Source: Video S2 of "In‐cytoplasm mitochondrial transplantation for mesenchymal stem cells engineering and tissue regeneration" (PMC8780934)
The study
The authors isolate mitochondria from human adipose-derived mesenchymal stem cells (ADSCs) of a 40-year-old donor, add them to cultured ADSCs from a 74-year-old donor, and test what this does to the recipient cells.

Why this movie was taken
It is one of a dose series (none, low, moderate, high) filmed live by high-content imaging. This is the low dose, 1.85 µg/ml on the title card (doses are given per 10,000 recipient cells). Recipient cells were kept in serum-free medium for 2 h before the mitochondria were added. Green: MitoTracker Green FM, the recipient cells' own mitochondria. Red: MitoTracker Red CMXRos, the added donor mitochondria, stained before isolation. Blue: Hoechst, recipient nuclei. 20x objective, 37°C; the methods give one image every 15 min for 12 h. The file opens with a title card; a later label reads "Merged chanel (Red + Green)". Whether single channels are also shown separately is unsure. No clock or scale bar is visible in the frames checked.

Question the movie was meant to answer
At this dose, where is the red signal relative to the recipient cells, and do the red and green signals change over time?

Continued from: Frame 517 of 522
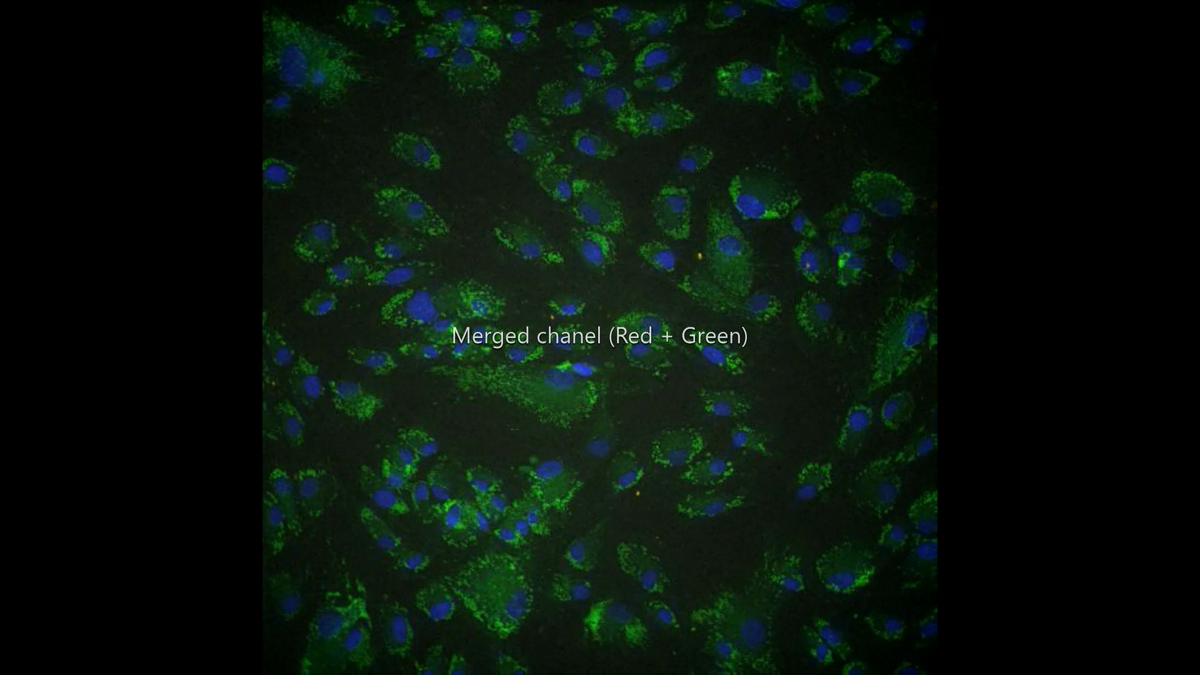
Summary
Donor mitochondria can affect recipient ADSCs only after reaching and attaching to them; in other cell types, endocytosis usually follows. Here, crawling recipients meet few distinct donor clumps. The three sequences replay the same 24 images, so if they span the stated 12 h, each step is about half an hour.

In the donor channel (frames 91 to about 235), one CMXRos-positive double speck appears first. Bright specks reach about seven by frame 181, probably by settling or clumping, then level off while fainter ones keep being added. A faint CMXRos haze also comes to surround many nuclei. In the host channel (about 235 to 379), MitoTracker Green reveals mitochondria around nuclei and along extensions. The cells crawl over one another, retract processes, slow to about half their early pace and become more compact, while their mitochondria become coarse granules, often near cell margins. In the merged channels (379 to the end), most donor specks lie in gaps, beside cells or over them only briefly. At least two seem to move with recipients, while the original pair comes apart. The merge shows no obvious CMXRos on host mitochondria.

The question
The movie answers this partly. At low dose, CMXRos signal is sparse and punctate, mostly between or beside recipients, occasionally over a cell (frames 379, 427, 517). Its bright sites rise to seven or eight, against none or one in the untreated movie and hundreds at high dose, where CMXRos comes to fill most cells in a mitochondria-like pattern. Within this movie, the weak CMXRos background increasingly follows the host mitochondria, which the untreated movie does not show. This suggests slight delivery or dye spread to many cells, but it is close to the display limit, and display scaling differs between movies. In other systems, MitoTracker Red can pass between cells without mitochondria (PMC10917768). Co-movement between frames 463 and 517 suggests lasting association with a few cells; surface attachment and uptake remain indistinguishable. MitoTracker Green changes from soft and perinuclear to coarse granules (379 versus 517), while its overall brightness fluctuates with the background, so mitochondrial mass cannot be inferred. Fusion is not shown.

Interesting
First, the large flat cell builds a row of host mitochondria at its advancing margin (frames 283 to 319, replayed by 463). They could supply local ATP for migration; lung fibroblasts also place mitochondria at the leading edge (PMC9870082). The redistribution is fairly clear, though a neighbour may contribute; its function here is a guess. Higher-magnification imaging with a membrane marker, an ATP sensor and microtubule disruption could test this.

Second, recipients become compact, slow down, and their mitochondria coarsen by frame 517. The untreated movie does the same to a similar degree from a sharp start, so neither donor mitochondria nor early soft focus is needed to explain it. Serum deprivation, light stress or mitochondrial fragmentation remain possible. Serum-fed and unilluminated controls, with confocal imaging, would separate these.

Third, a few recipients have much larger nuclei (frames 91, 379, 517), and so do a few untreated cells, suggesting polyploidy or senescence already present in this aged-donor culture. The size difference is clear; its cause is unknown. DNA content, p16 and senescence-associated β-galactosidase could distinguish them, and scoring donor contacts per cell area could test whether such cells capture more.

